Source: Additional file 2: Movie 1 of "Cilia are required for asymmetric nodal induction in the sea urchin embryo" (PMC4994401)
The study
The authors examine cilia in sea urchin gastrulae, including the archenteron (the forming primitive gut), and test whether cilia play a part in left-right asymmetric nodal expression. Long cilia on the outer ectoderm were already known.

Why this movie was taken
It is a direct look at a live, unlabelled early to mid-gastrula embryo, with no stated genetic or drug perturbation (probably Paracentrotus lividus; the species is not stated for the movie). The view is lateral-vegetal, aimed at laterally invaginating cells at the posterior aspect of the archenteron. At these stages embryos were put in sea water with 0.5–1.0 % methylcellulose to slow any ciliary beating; 100x oil objective. A: bright field. B: the same movie as temporal difference imaging, each frame subtracted from the next; black means no change between two frames, so whole-embryo drift also gives signal. No fluorescent marker. The caption mentions a white box and magnified panel (a'), not seen in the first and last frames. Acquired at 55 frames per second and described as real-time; no clock or scale bar seen in those frames.

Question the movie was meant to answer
Is there any ciliary movement on the invaginating archenteron cells, and if so, where and of what kind?

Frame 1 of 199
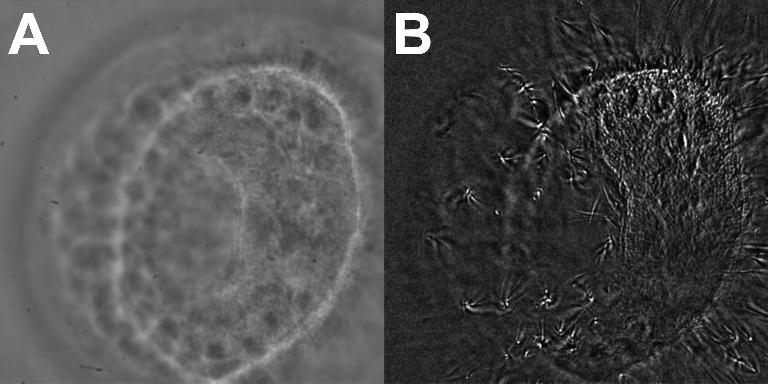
This is a living sea urchin gastrula whose vegetal epithelium is folding inward to form the archenteron. Each cell of this epithelium typically carries a single motile cilium on its apical face, where dynein slides microtubule doublets to bend it. As the sheet invaginates, that outer face comes to line the gut lumen, so any cilia on these cells would end up pointing into the cavity. In vertebrate left-right organizers, cilia in such a cavity drive or sense flow that biases nodal; whether archenteron cells here have moving cilia at all is what the movie tests. Methylcellulose loads the cilia to slow their beat, and at 55 frames per second the invagination itself should look almost static.

The ectoderm is already beating, with long filaments in the difference image fringing the outer surface. Several thin filaments also project from the curved inner tissue edge, probably the apical border of the laterally invaginating cells, into the space beside it, and small star-like groups of lines lie across the neighbouring out-of-focus cells. Each star may be one cilium caught in successive positions. The grainy signal filling the thick tissue probably reflects slight drift or intracellular granule motion, not cilia. One frame cannot yet give beat pattern or direction.

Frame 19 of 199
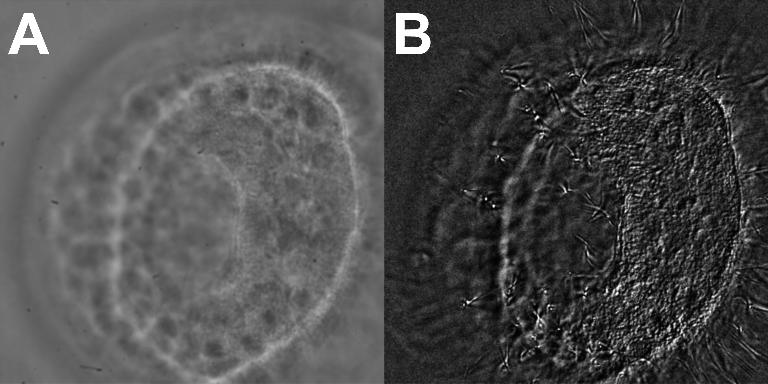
The cells at the archenteron's inner edge carry cilia that keep moving throughout this third of a second. Fine filaments recur along the same stretch of the curved border, reaching into the cavity at changing angles; some are nearly straight, others bowed or hooked. Bending from roughly fixed sites suggests dynein-driven beating by anchored cilia rather than debris carried past. Neighbours point in different directions with no obvious travelling wave, so coordination is not evident, and these samples are too sparse to give frequency or stroke shape. Whether the beating moves fluid is untested here.

The invaginating epithelium itself holds its shape, as expected when cell-shape change takes minutes. Signal in the thick tissue and along the embryo's outlines brightens and fades from frame to frame, which favours small whole-embryo shifts, probably from the beating ectodermal cilia, over the granule motion I suggested earlier. The inner filaments persist when that signal is weak, so drift cannot explain them.

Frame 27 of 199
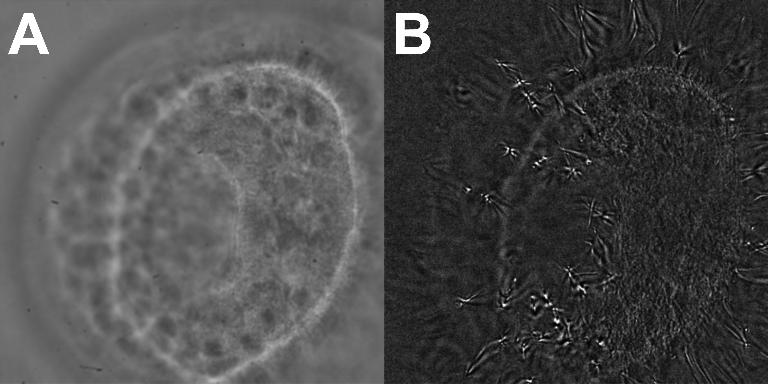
The archenteron cells' cilia keep beating across this 0.15 s, and this is the clearest evidence so far that the motion is their own. The signal from the thick tissue has fallen almost to background, so the embryo is nearly still between these two exposures, yet filaments along the inner curved border and on neighbouring cells remain sharp. Their angles shift noticeably within one or two frames (roughly 20–40 ms) while the clusters stay near the same places, as expected of anchored, dynein-driven cilia still beating quickly despite methylcellulose.

Many of these cilia show as V or crossed shapes, probably the shaft's old and new positions. A single subtraction compares only two moments, so the many-armed stars I read as one cilium may include overlapping neighbours or cilia seen nearly end-on. The tissue signal surged and changed its grain direction before fading, which supports brief shifts of the whole embryo. The gut wall itself did not visibly move, and no shared beat direction is apparent.

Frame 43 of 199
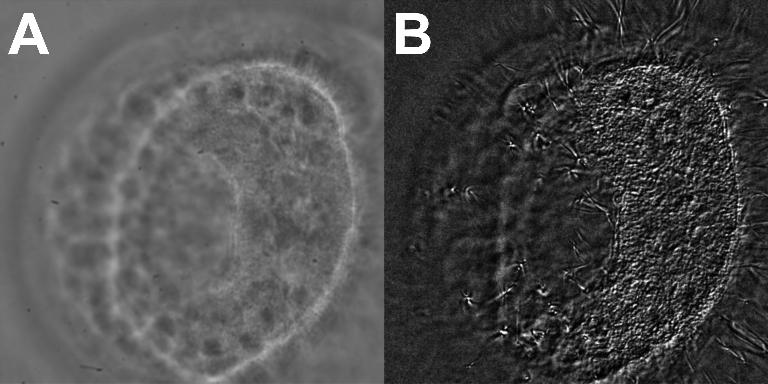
The archenteron cells' cilia keep beating through this roughly 0.3 s, and their shape changes point to active bending. Along the middle of the inner border, filaments reach far into the cavity as nearly straight shafts, fold into angled, tent-like forms about 50 ms later, then extend again. A lower site briefly shows a tight hook. This fits bends passing along anchored axonemes, though cilia tilting through focus could also change their apparent shape. The angled form looks similar in two samples about 40 ms apart, so I cannot tell a pause from a repeated cycle, nor give a frequency.

The tissue signal surges again, its grain switching between orientations within tens of milliseconds while the gut wall keeps its form. These surges ride on a slow movement in one direction: over this interval the whole embryo slides by a little under 1 % of its width and turns by about a third of a degree. Turning points to torque on the embryo, probably from ectodermal cilia pulling unevenly, although flow in the medium could add to it. Neighbouring cilia still show no shared direction.

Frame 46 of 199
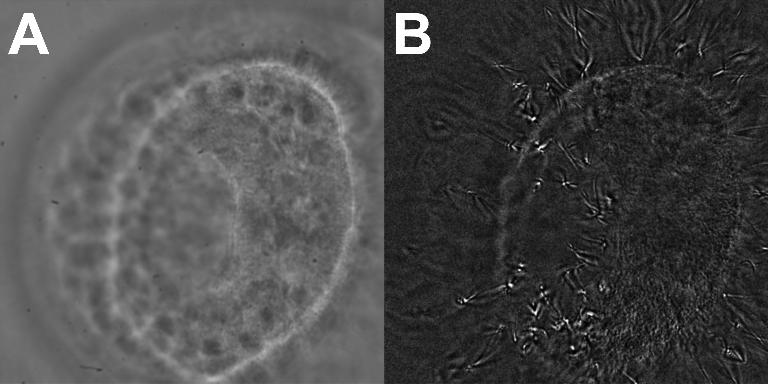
The archenteron cells' cilia go on beating while the embryo itself comes almost to rest between the last two exposures, so this 55 ms again separates ciliary motion from drift. The tissue signal drops step by step in each frame, as the embryo's slow one-way movement, which is uneven, briefly slackens. What remains is strongest in the tissue at one end of the archenteron, as expected if the embryo is turning slightly as well as sliding.

Along the middle of the inner border, a long shaft reaching into the cavity gives way to shorter, steeper paired lines nearer the gut wall, while a bowed filament appears beside it and others emerge farther along. Such redirection within two or three frames fits dynein-driven bending, with paired lines probably marking old and new shaft positions. One small star keeps to its own small territory while its arms change, supporting a single anchored cilium, perhaps seen nearly end-on. Neighbours still change out of step, and no full cycle is resolved.

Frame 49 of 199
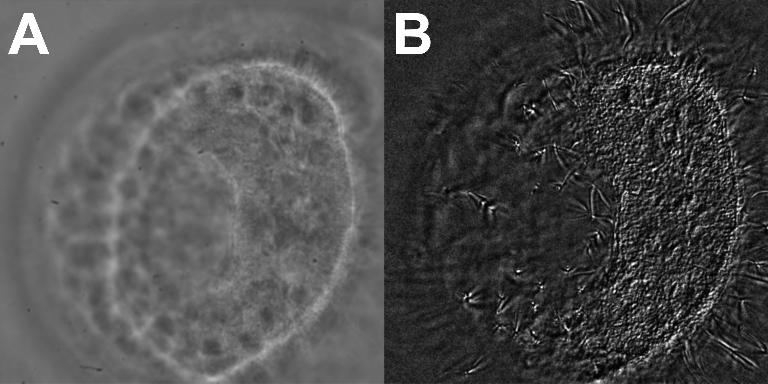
The archenteron cells' cilia keep beating through these roughly 55 ms, and one site along the middle of the inner border shows how quickly a cilium can change shape. A compact cluster of short lines shrinks, opens into a long shaft standing nearly parallel to the gut wall, and by the next exposure forms an angled, tent-like figure whose arms reach that wall. This fits a dynein-driven bend in a cilium anchored at the apical surface, with old and new positions superimposed, though overlapping neighbours could contribute. A similar form appeared earlier along this stretch, so the stroke may be repeating, but I still cannot give a period.

The tissue signal surges, falls, then surges harder in successive frames, with its grain changing, so the embryo's slow movement comes in unequal steps. Ectodermal cilia pulling unevenly would do this; vibration of the stage could add to the unevenness but not to the slow turning. The gut wall's form is unchanged, and nearby cilia show no common direction.

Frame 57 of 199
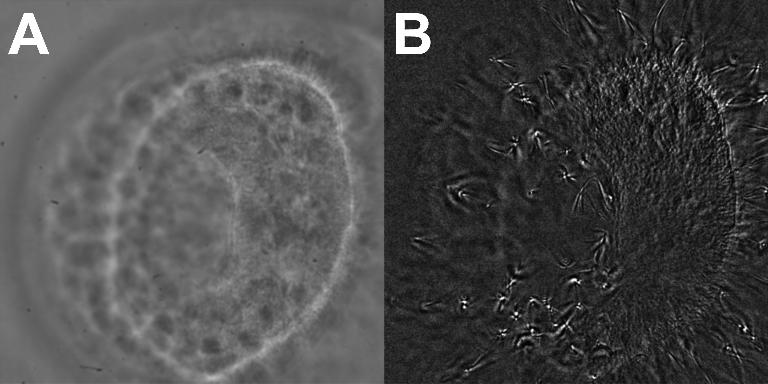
One archenteron cell's cilium along the middle of the inner border now shows a smooth bend. Its tent-like form narrows over about 55 ms, then rounds into a continuous arch. One limb stays near the gut wall, presumably at the anchored base, while the other swings farther into the cavity and spreads into several lines by the end. A single curved shaft fits dynein-driven bending better than crossed neighbours do, so the earlier tents were probably this cilium sharply bent, blurred by superimposed positions. The gradual change over about 0.15 s fits a stroke slowed by methylcellulose load, but no full cycle is visible. Nearby cilia keep changing direction independently.

The embryo's motion is also clearer. The tissue signal falls and ends as streaks radiating from a quiet spot beside the gut wall, the pattern expected from slight rotation about that point. This supports the rotation suggested earlier and favours torque from ectodermal cilia over simple sideways stage vibration, without proving it.

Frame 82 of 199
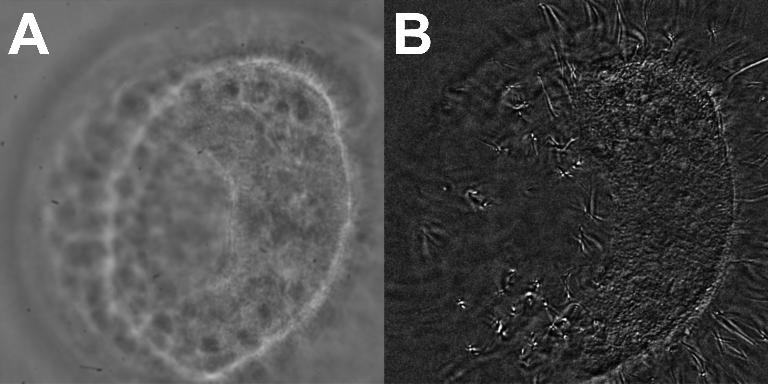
The archenteron cells' cilia beat throughout this 0.45 s without a visible pause, and the star farther into the cavity now shows a repeating stroke. Its bright crossing point sweeps gradually toward the mid-border group, then resets as a long slanting shaft appears; the same shaft is seen three times, about 0.2 s and then 0.15 s apart. A gradual sweep with a quick reset at one site fits an anchored, dynein-driven cilium beating some five to seven times a second, either rotating or alternating fast and slow strokes.

The middle of the inner border is harder to time. Its arch fades, a long oblique shaft reaches the gut wall, a compact cluster follows, and a narrow tent reappears about 0.3 s after the arch. By the end, a shaft nearly parallel to the wall meets a short arm. Neighbours may be mixed here, so 0.3 s is not a period. The next site along the border changes its own fan of lines, out of step.

The gut wall lights up in some exposures and almost vanishes in others, so the embryo slides as well as turning, by about half a degree here. Continued turning in one direction keeps ciliary torque more likely than stage vibration. The gut wall keeps its form.

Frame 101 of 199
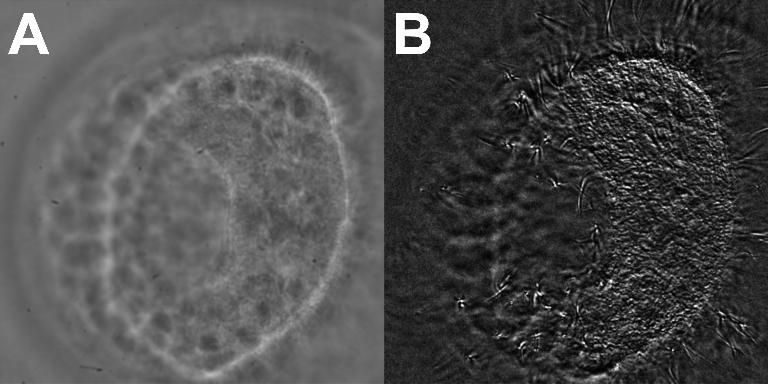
The archenteron cells' cilia beat on through this 0.35 s, and the cilium in the middle of the inner border appears to return to two earlier shapes, strengthening the case for a repeated stroke. Its long shaft meeting a short arm opens into several crossed lines, then re-forms about 0.24 s after the first. Within the next 0.1 s the shaft bows and curls into a smooth arch like the one seen 0.8 s ago, as dynein-driven bending of an anchored axoneme would produce. Both intervals may span several beats, so neither is a period, and crossing neighbours may add lines. The next cilium along goes from a fan to narrow paired lines and back open on its own schedule.

The embryo keeps sliding and turning in the same direction, by about another half degree. When sliding slackens, tissue streaks radiate from a quiet spot nearer the outer ectoderm than the previous pivot. Such a moving pivot is expected when steady turning is added to uneven sliding, and it fits uneven ciliary torque. The gut wall keeps its form.

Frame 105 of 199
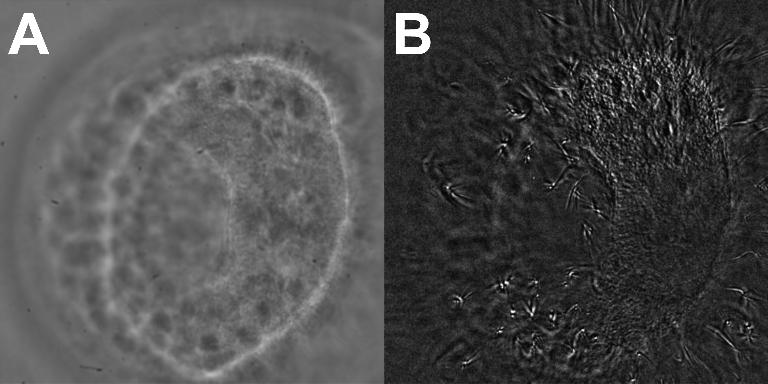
The archenteron cells' cilia keep bending through these roughly 70 ms, and the mid-border site changes again from arch to tent. The arch holds its form for about one exposure while short oblique pieces appear beside the gut wall. These become a straight limb joining the shaft, and by the end the limb breaks up as a curved shaft reappears. The arch heads toward the wall at a higher point than the tent's limb does, and both show in the last frame. That weakens my reading of arch and tent as one cilium: two neighbours may cross here, or one shaft may be caught in two positions. The tent's near-identical look in two successive subtractions is not proof of a pause, since these share an exposure. The next cilium along closes into a narrow spindle, then opens, on its own timing.

The embryo's shift gives way to slight rotation, with tissue streaks pointing away from a quiet zone in the thick wall. The gut wall's form is unchanged.

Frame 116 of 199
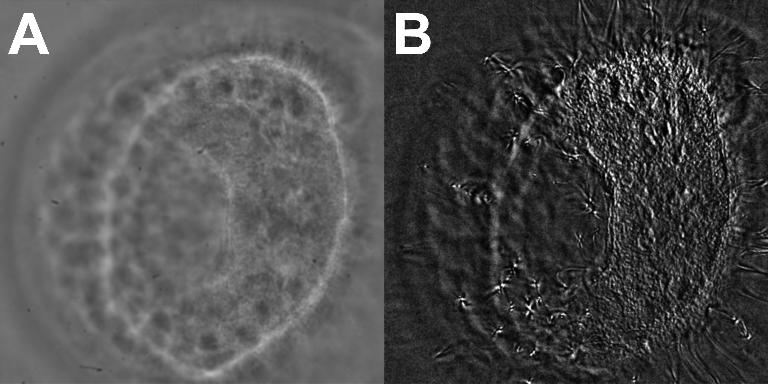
The archenteron cells' cilia keep bending through this 0.2 s, and a nearly still moment helps separate neighbours at the mid-border site. With the tissue signal almost gone, one long shaft reaches far into the cavity while a separate tent-like figure stands beside it, both ending near the gut wall. This supports at least two cilia crossing here, so the recurring shapes I assigned to one cilium are weaker evidence for a repeated stroke.

Over the next 90 ms or so the long shaft steepens and gives way to a compact cluster close to the wall, as dynein-driven bending would produce, though tilting out of focus could add to it. The next site opens from a narrow spindle into two Vs, then closes on its own timing. The star farther into the cavity again follows its slanting shaft with a gradual sweep of its crossing point over about 0.1 s, staying within the same small territory, probably a cilium on an underlying cell seen nearly end-on.

Tissue signal returns within about 20 ms of that stillness, so the embryo's one-way sliding and turning comes in uneven steps; the gut wall keeps its form.

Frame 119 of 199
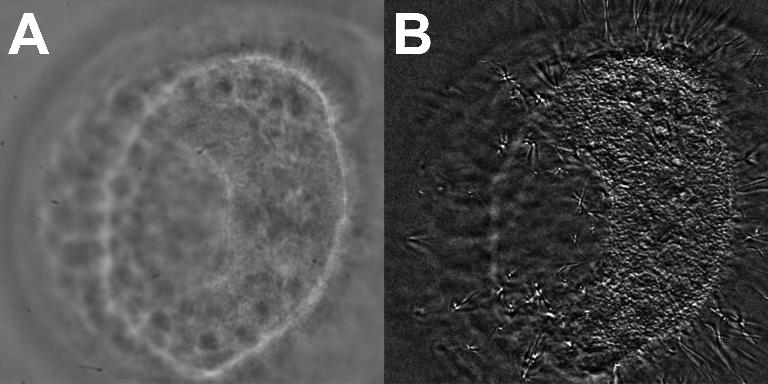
The archenteron cells' cilia keep beating through these 55 ms, and the mid-border group opens from a compact cluster into several long shafts. A V of shafts spreads roughly along the gut wall, thins to one prominent shaft with short crossing pieces, and then becomes a many-armed star with one limb slanting toward the wall. The crossing region stays nearly in place, a little inside the cavity. So I was too confident in anchoring these shafts at the wall: one cilium may arise from an underlying cell, although two cilia crossing would look similar. Dynein-driven bending still best explains the fast reorientation around a stable site. The next site along the border stays a small crossed form, again out of step.

The embryo's movement slackens, then picks up again with the tissue grain turned and the gut wall's outline gone, as expected when the momentary step switches from across the wall to along it. The steps therefore vary in direction around the embryo's slow net slide, as uneven pull from many ectodermal cilia would make them.

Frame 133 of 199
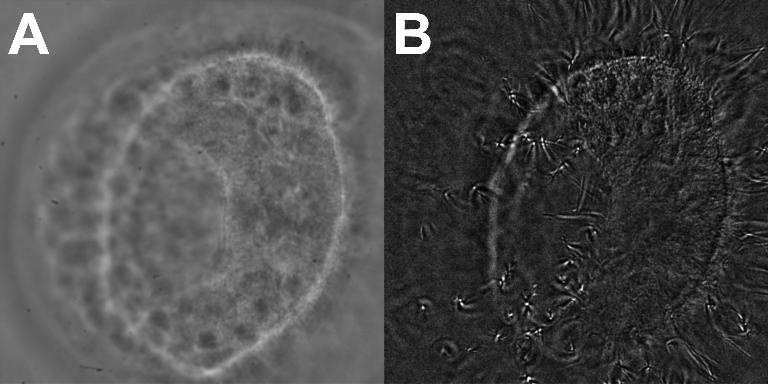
The archenteron cells' cilia beat on through this 0.25 s, and the mid-border group bends and straightens within it. The many-armed star opens over about 0.13 s into a smooth arch, one limb reaching the gut wall and the other ending among crossed lines in the cavity. The arch sharpens, breaks into shorter pieces, and gives way to a long straight shaft standing out from the wall, with separate paired shafts nearly parallel to it. Such smooth curvature followed by straightening fits dynein bending an axoneme, and the final separation again favours at least two cilia here. The shaft meeting the wall makes wall anchoring plausible again for one of them, though the other could still arise from an underlying cell. This is the third clear arch, about 0.45 s after the last, and the uneven spacing gives no period.

The embryo is jolted once more, then nearly stops. Residual tissue signal stays at one end, suggesting slight rotation, while the gut wall keeps its form.

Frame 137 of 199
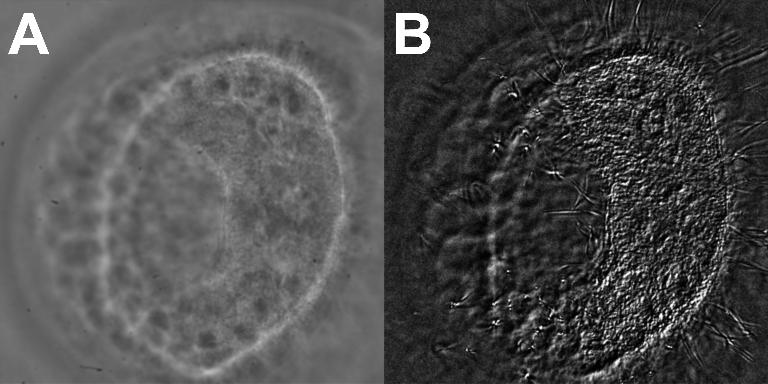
The archenteron cells' cilia keep beating through these roughly 73 ms, and the mid-border group goes from straight to sharply angled and back. The long shaft reaching the wall loses its wall-side half while its outer part meets an oblique limb in an L; by the end the straight shaft is back in nearly the same place. An anchored cilium bending and re-extending would do this, but the outer part hardly moves and unchanged segments cancel in subtraction, so two crossing cilia remain possible. The L's repeat in two successive subtractions may reflect one shared exposure, so this is not a measured beat.

A cilium slanting across the cavity joins a bright cross that stays put for about 40 ms, while the next site along the border changes from a hook to curved shafts on its own timing.

The embryo's motion first outlines the gut wall, eases, then surges within about 20 ms as the grain turns. The wall keeps its form.

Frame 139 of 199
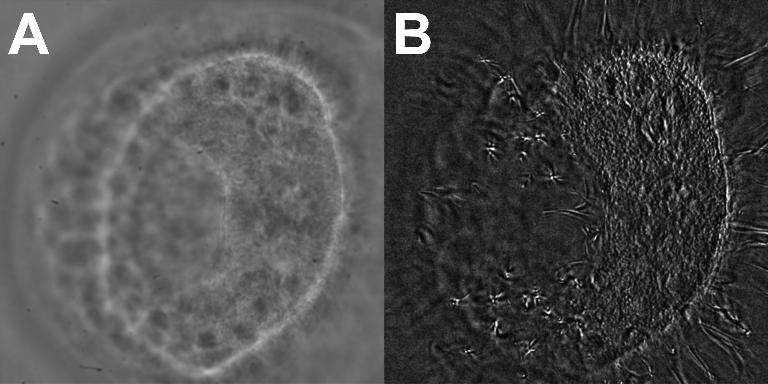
The cilia of the archenteron cells keep moving over these 36 ms, and the embryo's motion eases enough to show how widely they are spread. As the signal from the out-of-focus cells falls to background, small stars and crosses stand out on cells at both ends of the cavity, probably cilia pointing toward the viewer. Most cells appear to contribute no more than one, as a monociliated epithelium should, though cell borders are too blurred to be sure.

The bright cross in the cavity opens into a several-armed star at the same site while the slanting shaft beside it fades. They are therefore probably two cilia, not joined as my last note implied. The long mid-border shaft, straight at first, curves gently near the gut wall while its tip hardly moves, fitting a bend in that part of the axoneme, though a crossing neighbour could mimic it. The next site shrinks from curved shafts to a compact cluster, again out of step. The gut wall keeps its form.

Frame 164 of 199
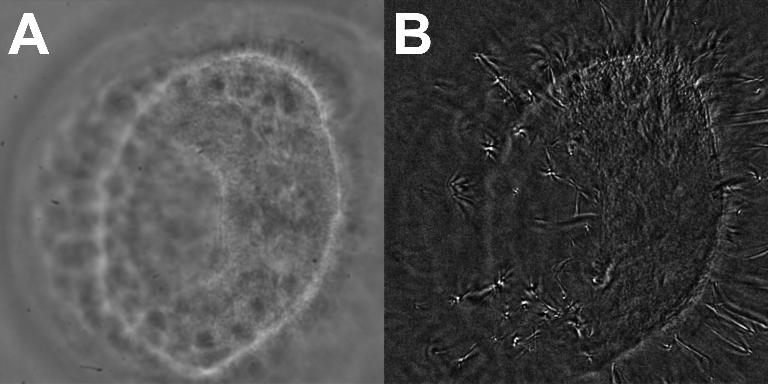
The archenteron cells' cilia keep beating through this 0.45 s, and the mid-border group now separates into two cilia more convincingly. Long crossing shafts give way within about 70 ms to a tent with one limb near the gut wall. The tent then narrows while a straight shaft lies apart from it, farther along the border. That shaft is still distinct at the end, when its neighbour forms an upright limb meeting a short arm. Each probably bends by its own dynein-driven stroke. Some earlier L and cross shapes were therefore probably overlaps, and their recurrence cannot time a beat.

The star farther into the cavity returns to nearly the same place, finally with a long arm slanting toward the wall, as expected of an anchored cilium tilting into the focal plane. Farther along the border, one filament ends as a tight hook.

The embryo continues its slow slide, by about 1 % of its width here, and turns by another half degree in the same sense. Gut wall and ectoderm move together as one body, so this is not invagination, and tissue streaks show the turning best whenever sliding slackens.

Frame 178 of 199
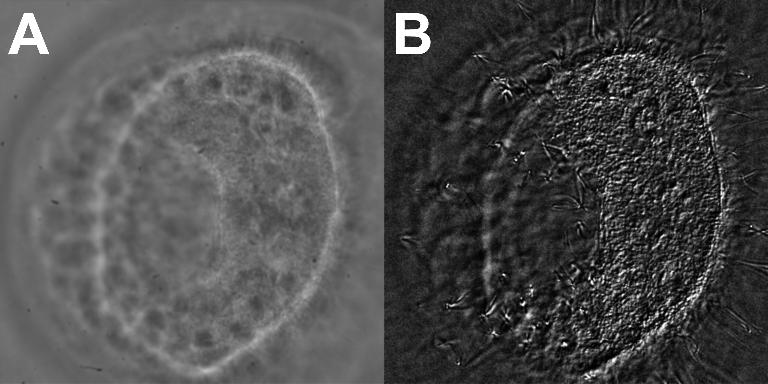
The cilia of the archenteron cells keep beating through this 0.25 s, and two members of the mid-border group bend within their own territories. One shaft reaches across the cavity from near the gut wall. It is almost straight at first, bows during the next 90 ms, later arches, and finally opens into a narrow loop, probably old and new positions sharing both ends. The other stays steeply upright, varying between straight, paired and S-curved forms. Changing curvature without travel fits dynein-driven bending of anchored axonemes. The two meet or cross near the wall at the end, so their exact bases remain uncertain.

The hook farther along the border compacts within about 40 ms, then fades, by unbending or leaving focus. The cavity star changes its arms while holding its site, again like an anchored cilium, and no common direction appears.

The embryo shifts, rotates slightly about a quiet spot in the thick wall, then shifts again, while the gut wall keeps its form.

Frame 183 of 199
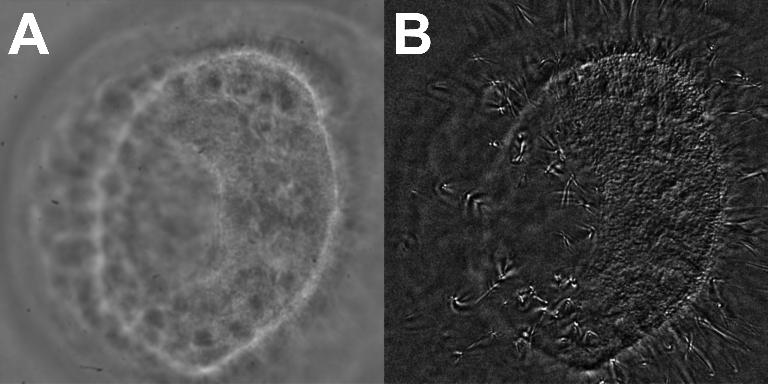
The archenteron cells' cilia keep beating through these 91 ms, and the site next along the border now looks like two cilia. Its narrow spindle holds for about 40 ms, then a shaft slants toward the gut wall while a small crossed form persists farther into the cavity. By the end the two are clearly apart, with a V beside the wall. I had treated this site as one cilium, so some of its opening and closing was probably two neighbours moving in and out of overlap.

In the mid-border group, the loop across the cavity fades within about 20–40 ms, leaving mainly an upright shaft. Several crossing shafts then spread out, ending as close upright pairs beside a limb slanting to the wall. Dynein-driven bending fits this rapid reorientation at fixed sites, but the crossings hide which shaft has which base.

The embryo's jolt subsides abruptly, then weaker shifts continue with changing grain; the gut wall keeps its form.

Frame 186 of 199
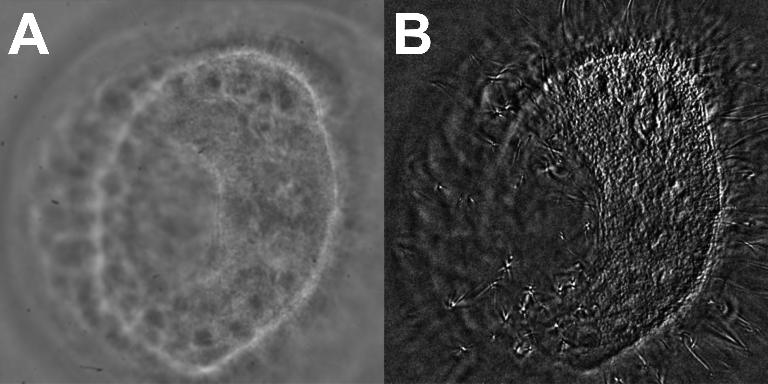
The embryo's slow slide and turn quicken over these 55 ms, while the archenteron cells' cilia keep bending. Tissue signal rises first at one end of the embryo while the middle of the thick wall stays quiet, then spreads through the whole wall and outlines the gut border. This suggests turning at first, then more sliding across the wall, as uneven ectodermal beating would cause. The nearly identical grain in the last two subtractions does not show a sustained push, because neighbouring frames in this movie often share much of their picture. The gut wall keeps its form.

In the mid-border group, the upright pair narrows, weakens and is gone by the end, leaving faint curved lines near the wall, probably as the cilium bends or tilts out of focus. The two neighbours farther along shrink to small points at separate sites, supporting two cilia there. Meanwhile the cluster on the other side of the group opens into a star with curved arms, so the cilia still do not act in step.

